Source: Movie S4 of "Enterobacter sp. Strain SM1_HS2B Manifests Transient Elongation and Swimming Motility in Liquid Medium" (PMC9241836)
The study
The authors grow Enterobacter sp. SM1_HS2B, a hyperswarming strain derived from the mouse-faecal isolate SM1 by serial passage from the swarm edge on soft agar, in LB broth at 37°C. They dilute it repeatedly into fresh medium and follow cell length and motility by microscopy of samples sealed between slide and coverslip.

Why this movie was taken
It belongs to the analysis of how long cells move. It is a single-panel phase-contrast view of one long cell in liquid (20×, 0.4 NA objective). The cell is unlabelled and appears bright on grey. The thin blue line on it is a computed contour added by the authors, not fluorescence; the supplement describes it as a 3D contour superimposed on the cell. In the 3D tracking, pixel intensity along the cell was used to estimate height relative to the focal plane. The movie plays in real time (label "1x real-time"); no clock is printed. Scale bar 50 µm.

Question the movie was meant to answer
How does the body of a long cell move, and does its shape change, while the cell is in liquid?

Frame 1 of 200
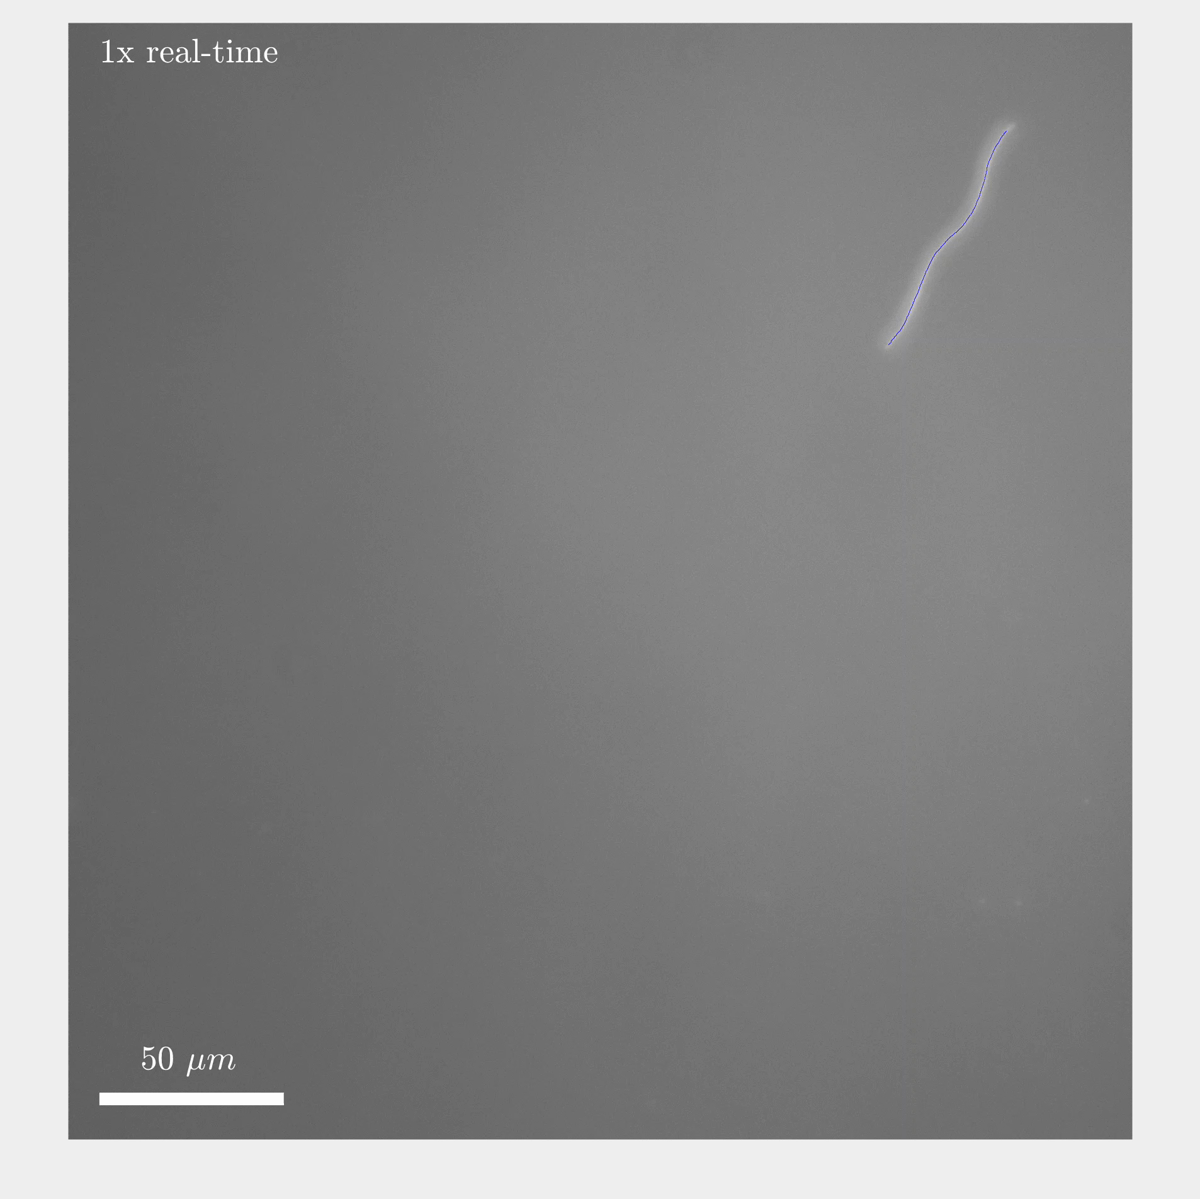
The subject is one living Enterobacter filament: a rod that has kept elongating without dividing, so a continuous peptidoglycan-walled body runs about 70 µm, against the few micrometres typical of enterobacteria. In related bacteria such as E. coli, filaments carry many nucleoids in shared cytoplasm and many flagella along their sides. Each flagellum is a helical filament turned by a proton-driven motor in the envelope. Counterclockwise rotation lets neighbouring flagella bundle and push, and the body counter-rotates to balance the torque; a switch to clockwise loosens the bundle. Flagella cannot be resolved here, so their action must be read from the body.

At this size viscosity overwhelms inertia, so the cell moves only while its motors work. The movie tests whether so long a body, probably driven by several bundles, can still swim, and whether it behaves as a rigid rod or flexes under thrust and drag.

At the start the cell lies extended and unbroken, with no visible constriction, though a septum could escape this magnification. Its traced midline weaves gently from side to side, which could be a fixed helical or wavy shape of the wall seen in projection, or elastic bending by flagellar forces. A single frame cannot separate these or show whether the cell is swimming.

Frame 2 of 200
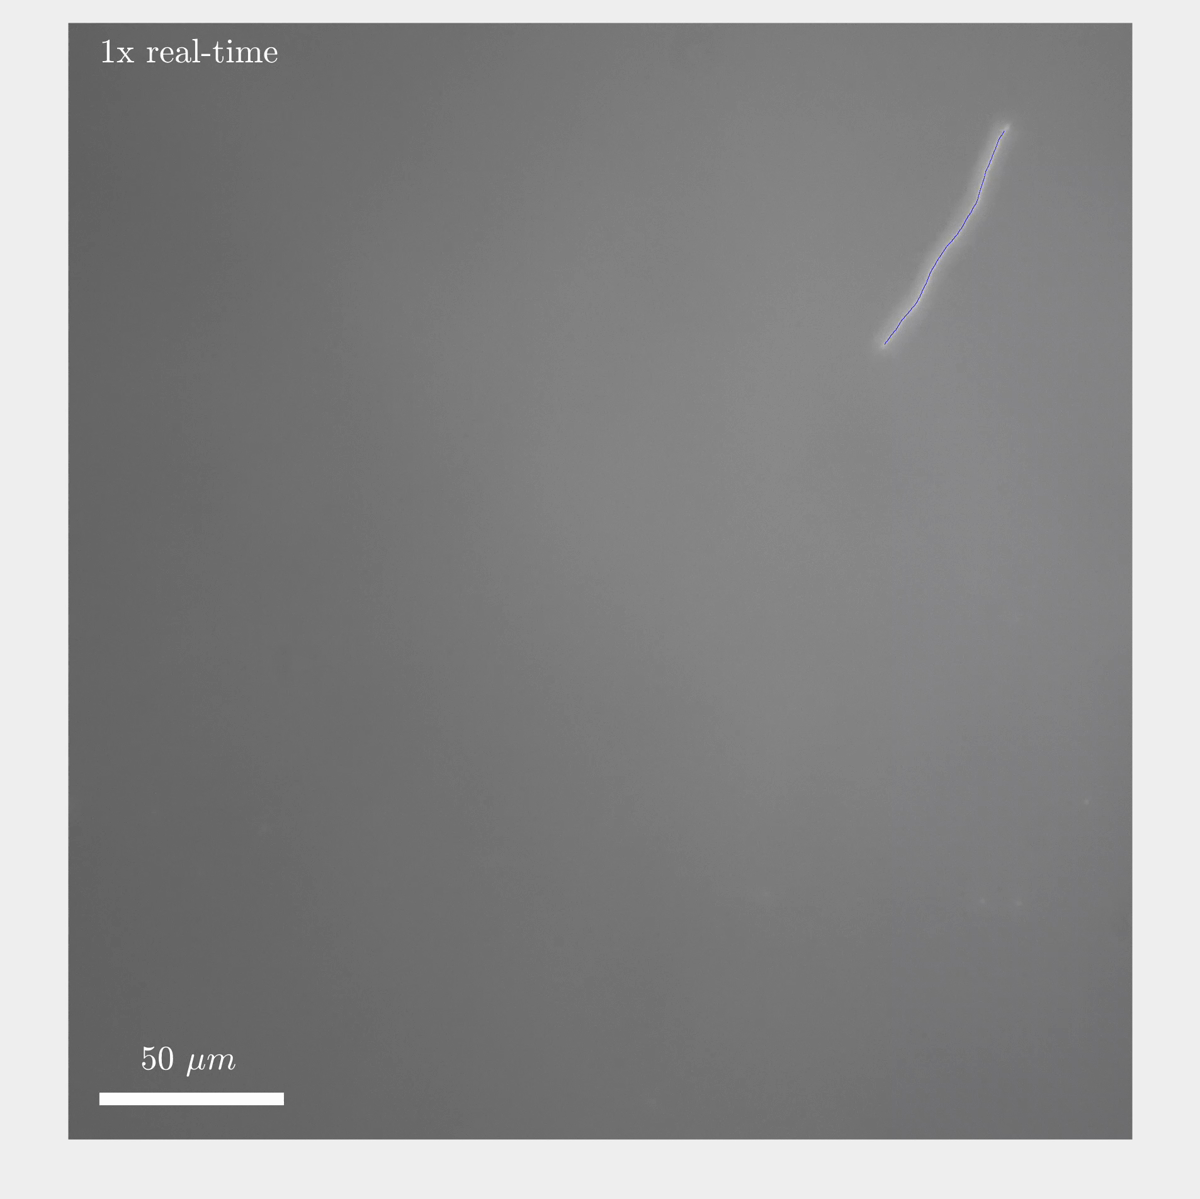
The filament is already changing its projected shape within one frame step, before it has travelled noticeably. Its ends shift by only about 1 µm, mostly sideways, while the pronounced mid-body bend flattens and the bend near its lower end appears several micrometres farther up the body. The phase-contrast halo follows the same changes, so they are not just tracing error.

The favoured explanation is that the cell rolls about its long axis, turning a curved or helical body so that its bends slide or foreshorten in projection. This would be the counter-rotation expected from flagellar torque. Thermal motion is an unlikely cause, because a walled body this long should roll very little by diffusion in a fraction of a second, and bacterial walls are too stiff for heat to bend them this much. True flexing by unevenly distributed flagella remains possible. Repeated return of the same bends would favour rolling; two frames show neither that nor directed swimming.

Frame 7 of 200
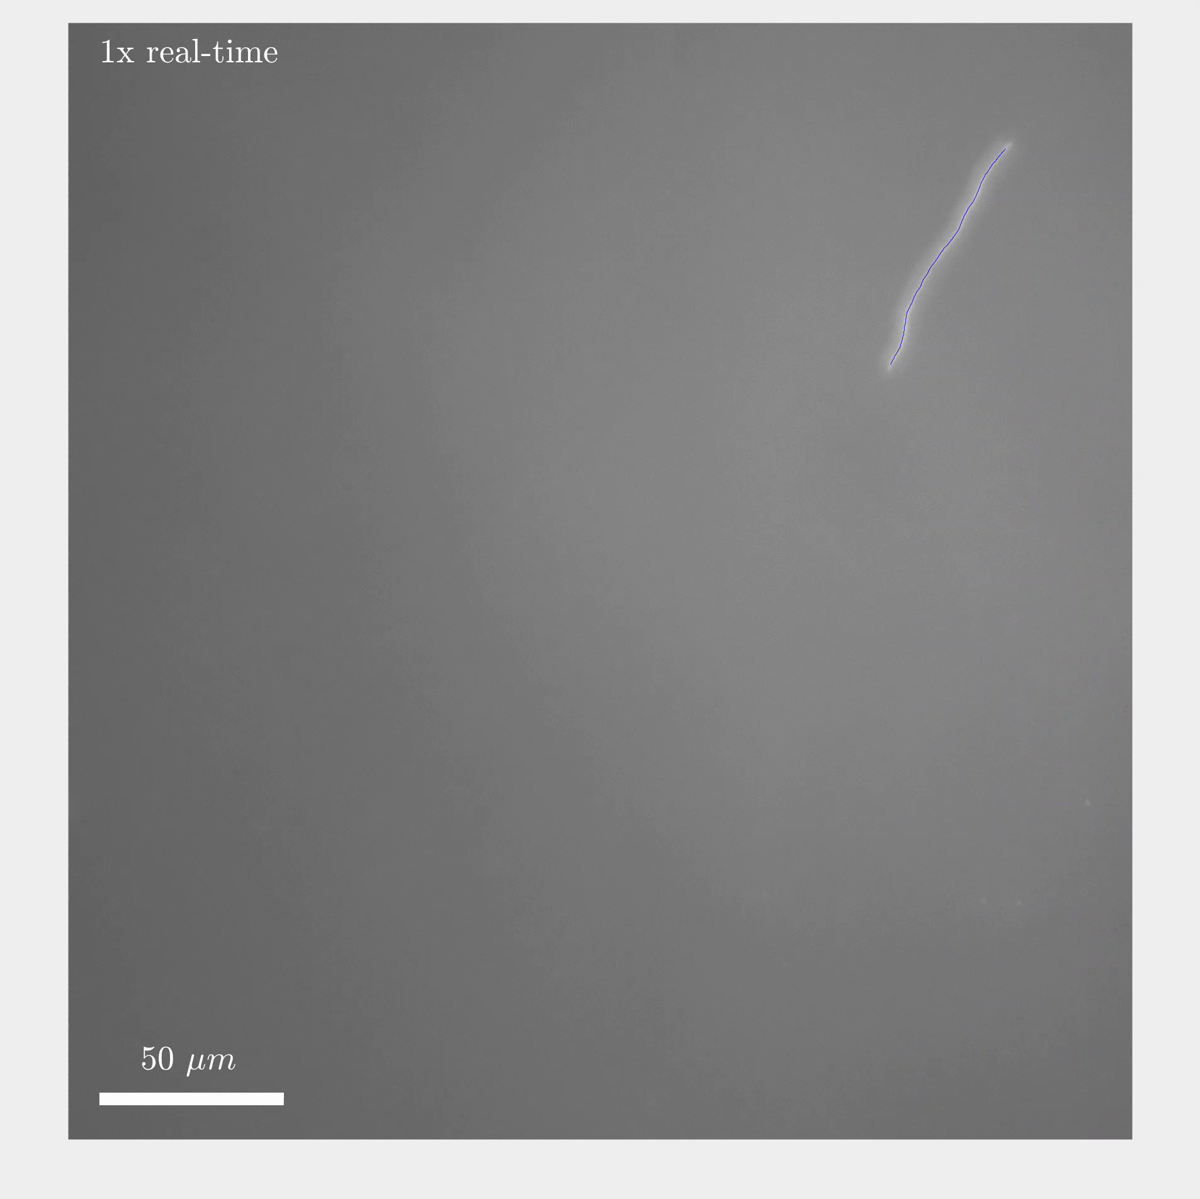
The filament is now swimming: its whole body has advanced about 5 µm with the same end leading. Both ends travel nearly the same distance, in small steps of the same sense, while distant specks hold their positions, which argues against bulk flow. Most of the movement lies along the body axis, the direction of least viscous drag, with a smaller sideways component. Flagella along this undivided body can therefore produce net thrust, although which stretches contribute cannot be seen.

The body keeps reshaping as it advances. Its shallow bends nearly flatten, return as a clear S of the opposite sense by frames 4–5, fade again and end as a nearly straight body with a bend behind the leading end. Both ends curve the same way as at the start while the middle has flattened, as if a cycle were close to complete. End-to-end length hardly changes. This alternation strengthens the case for a helical body rolling against flagellar torque, but the shapes do not yet repeat exactly, so active bending may be superimposed. Frames this widely spaced could alias a fast roll, so its rate and handedness remain unknown.

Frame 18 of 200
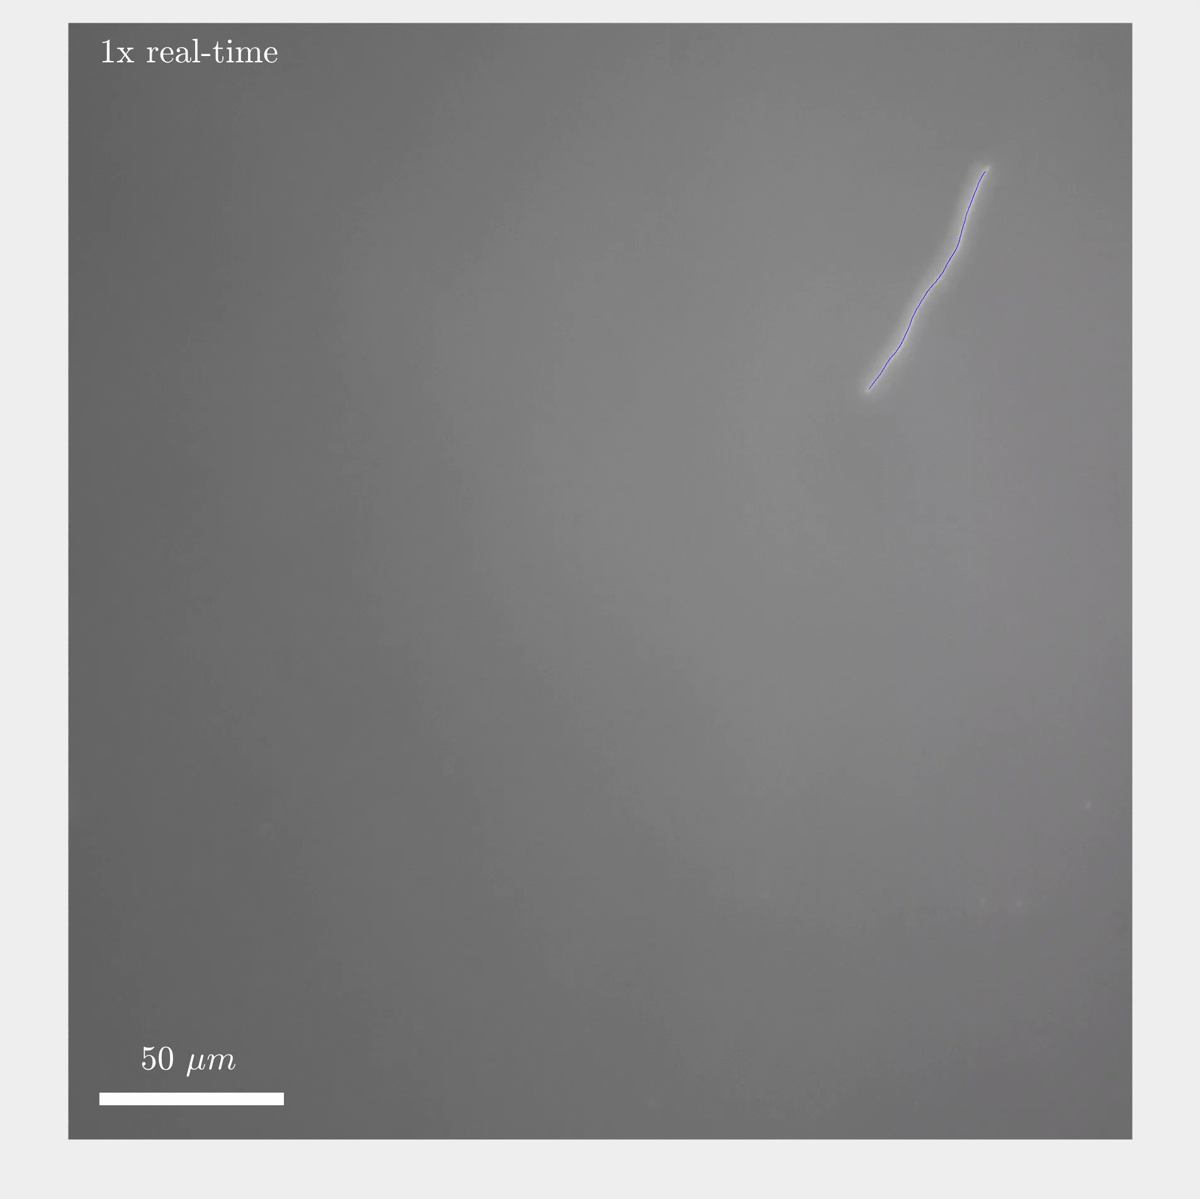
The filament keeps swimming under flagellar thrust, and its bends now recur, which is what a rolling helical body predicts. Its body advances another 8–9 µm, almost along its own axis, with the same end leading and about the same progress per frame as before. The cell neither stalls nor reverses, so its many flagella are pushing with a consistent net direction.

The shallow S of the body gives way to roughly its mirror image, nearly straightens, then returns close to its earlier form, including a passing hook at the leading end. A curved wall turned half a revolution would project as that mirror image, and a full turn would restore it. This makes rolling against flagellar torque likelier than irregular flexing, though a bending rhythm tied to the roll could look similar. The turning helical body may itself add some screw-like thrust, but that is a guess. Sampling could still hide extra turns, and handedness needs the depth data.

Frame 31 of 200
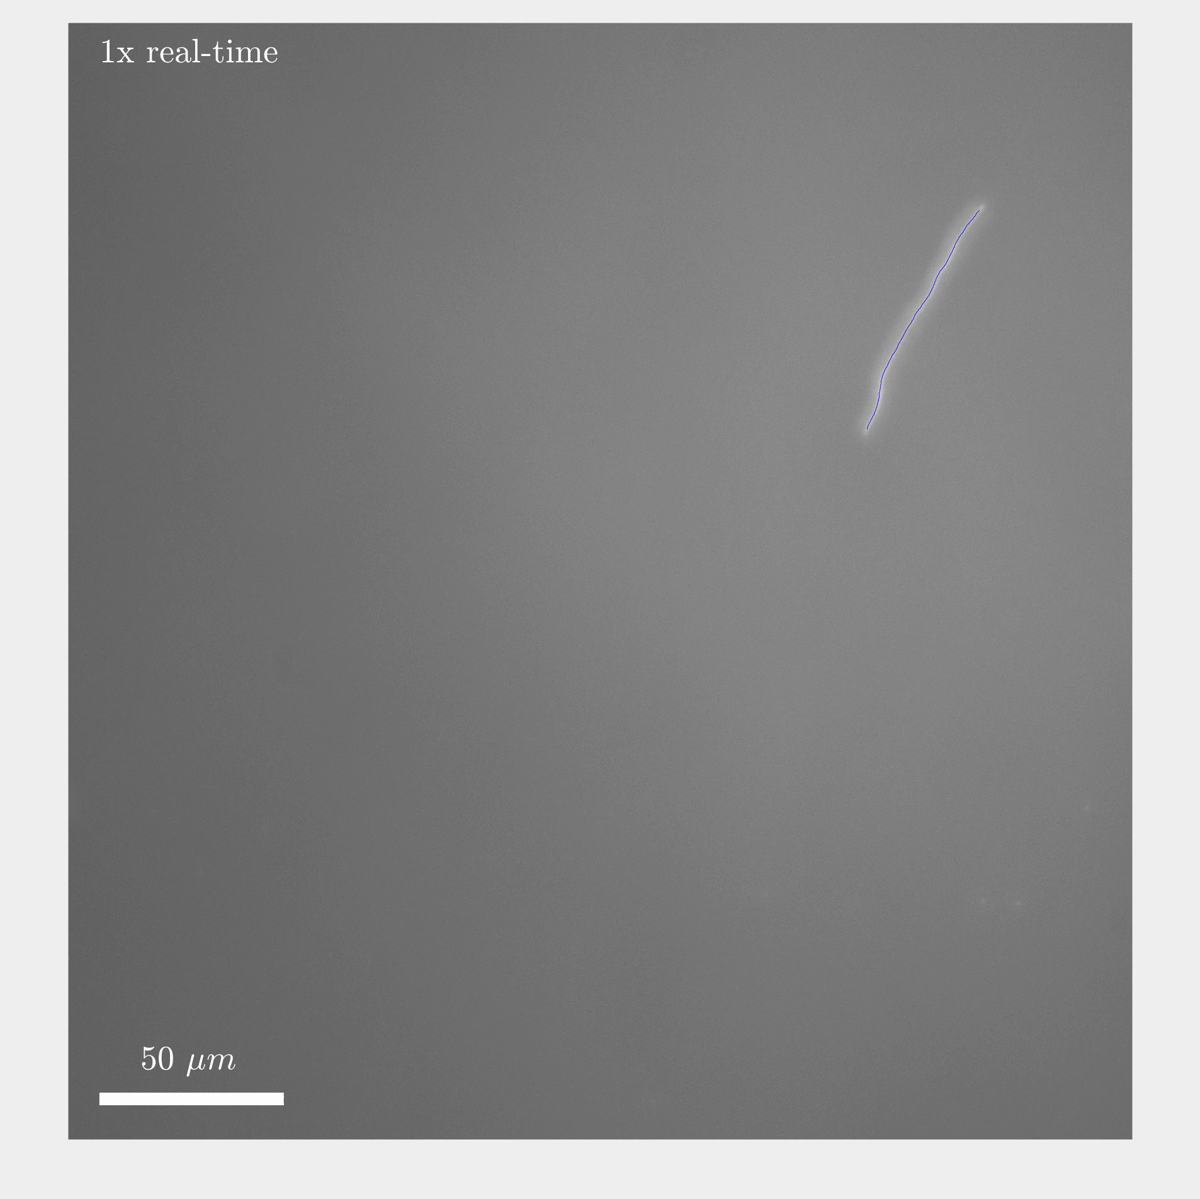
The filament is still rolling while its flagella push it steadily forward, and its shape changes now look close to cyclic. A strong S near frame 20 returns about eight frames later in nearly the same form, with roughly its mirror image between. After that, the body nearly straightens with the leading end hooked one way, passes through the S, and straightens again with the hook reversed. A stiff, irregular helix turned in quarter-turn steps would give this order, so flexing is now less needed as an explanation.

The cell covers about 10 µm along its axis at an even pace, and its length and heading hardly change. If eight frames is one turn, and not several aliased turns, it advances about 6 µm per roll. That is well below the body's roughly 40 µm bend spacing, so the helix slips in the fluid instead of boring through it.

Both ends swing about 4 µm to one side together, but the body as a whole shifts by less than 1 µm that way. Most of the swing is therefore wobble of the curved body, with a slow sideways drift beneath it to which a nearby glass surface may contribute.

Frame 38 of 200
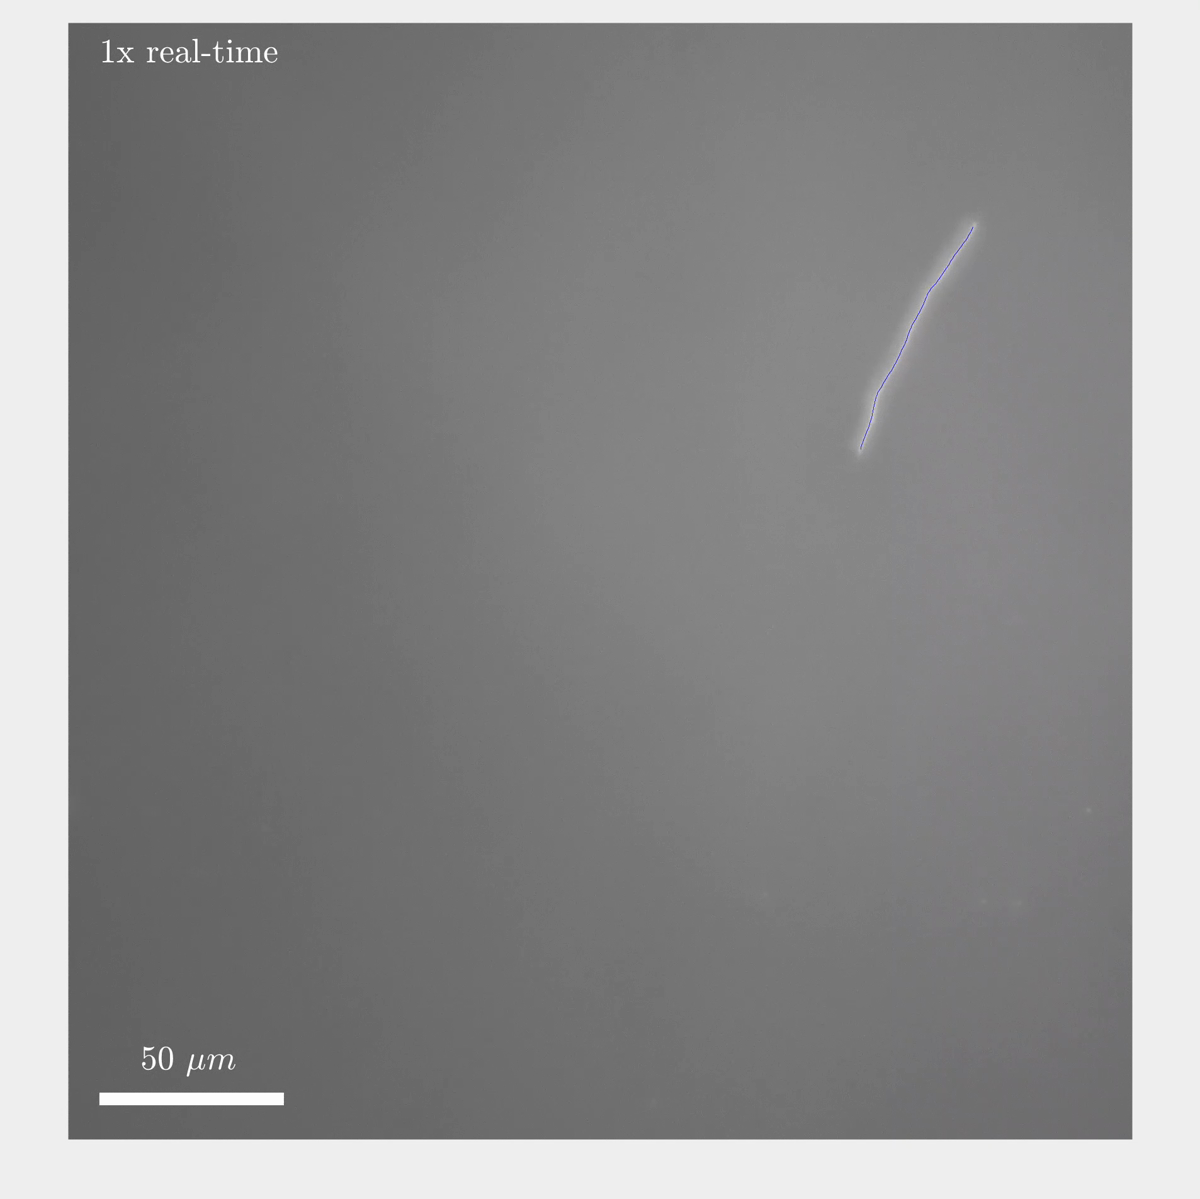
The filament completes roughly another roll while its flagella keep pushing it steadily forward. The body starts nearly straight with a small hook at the leading end, passes through a strong S and then an approximate mirror image, and after seven frames is close to its starting form. A turn takes seven to eight frames, with a little under 6 µm gained per turn. Both ends advance about 5 µm, nearly all along the axis, with just under 1 µm of sideways movement. Since the start the cell has drifted about 3 µm sideways against nearly 30 µm forward, always to the same side, so a small bias is building up beneath the wobble.

The bends also seem to travel in one direction: in successive frames, one moves from near the leading end back toward the middle. A helical body rolling in the sense that screws it forward would look like this, so its shape may add a little thrust to that of the flagella. If the flagella are left-handed and push counterclockwise, as in *E. coli*, the body helix would be right-handed. Undersampling could reverse the apparent direction, and a bending wave in the body is not excluded.

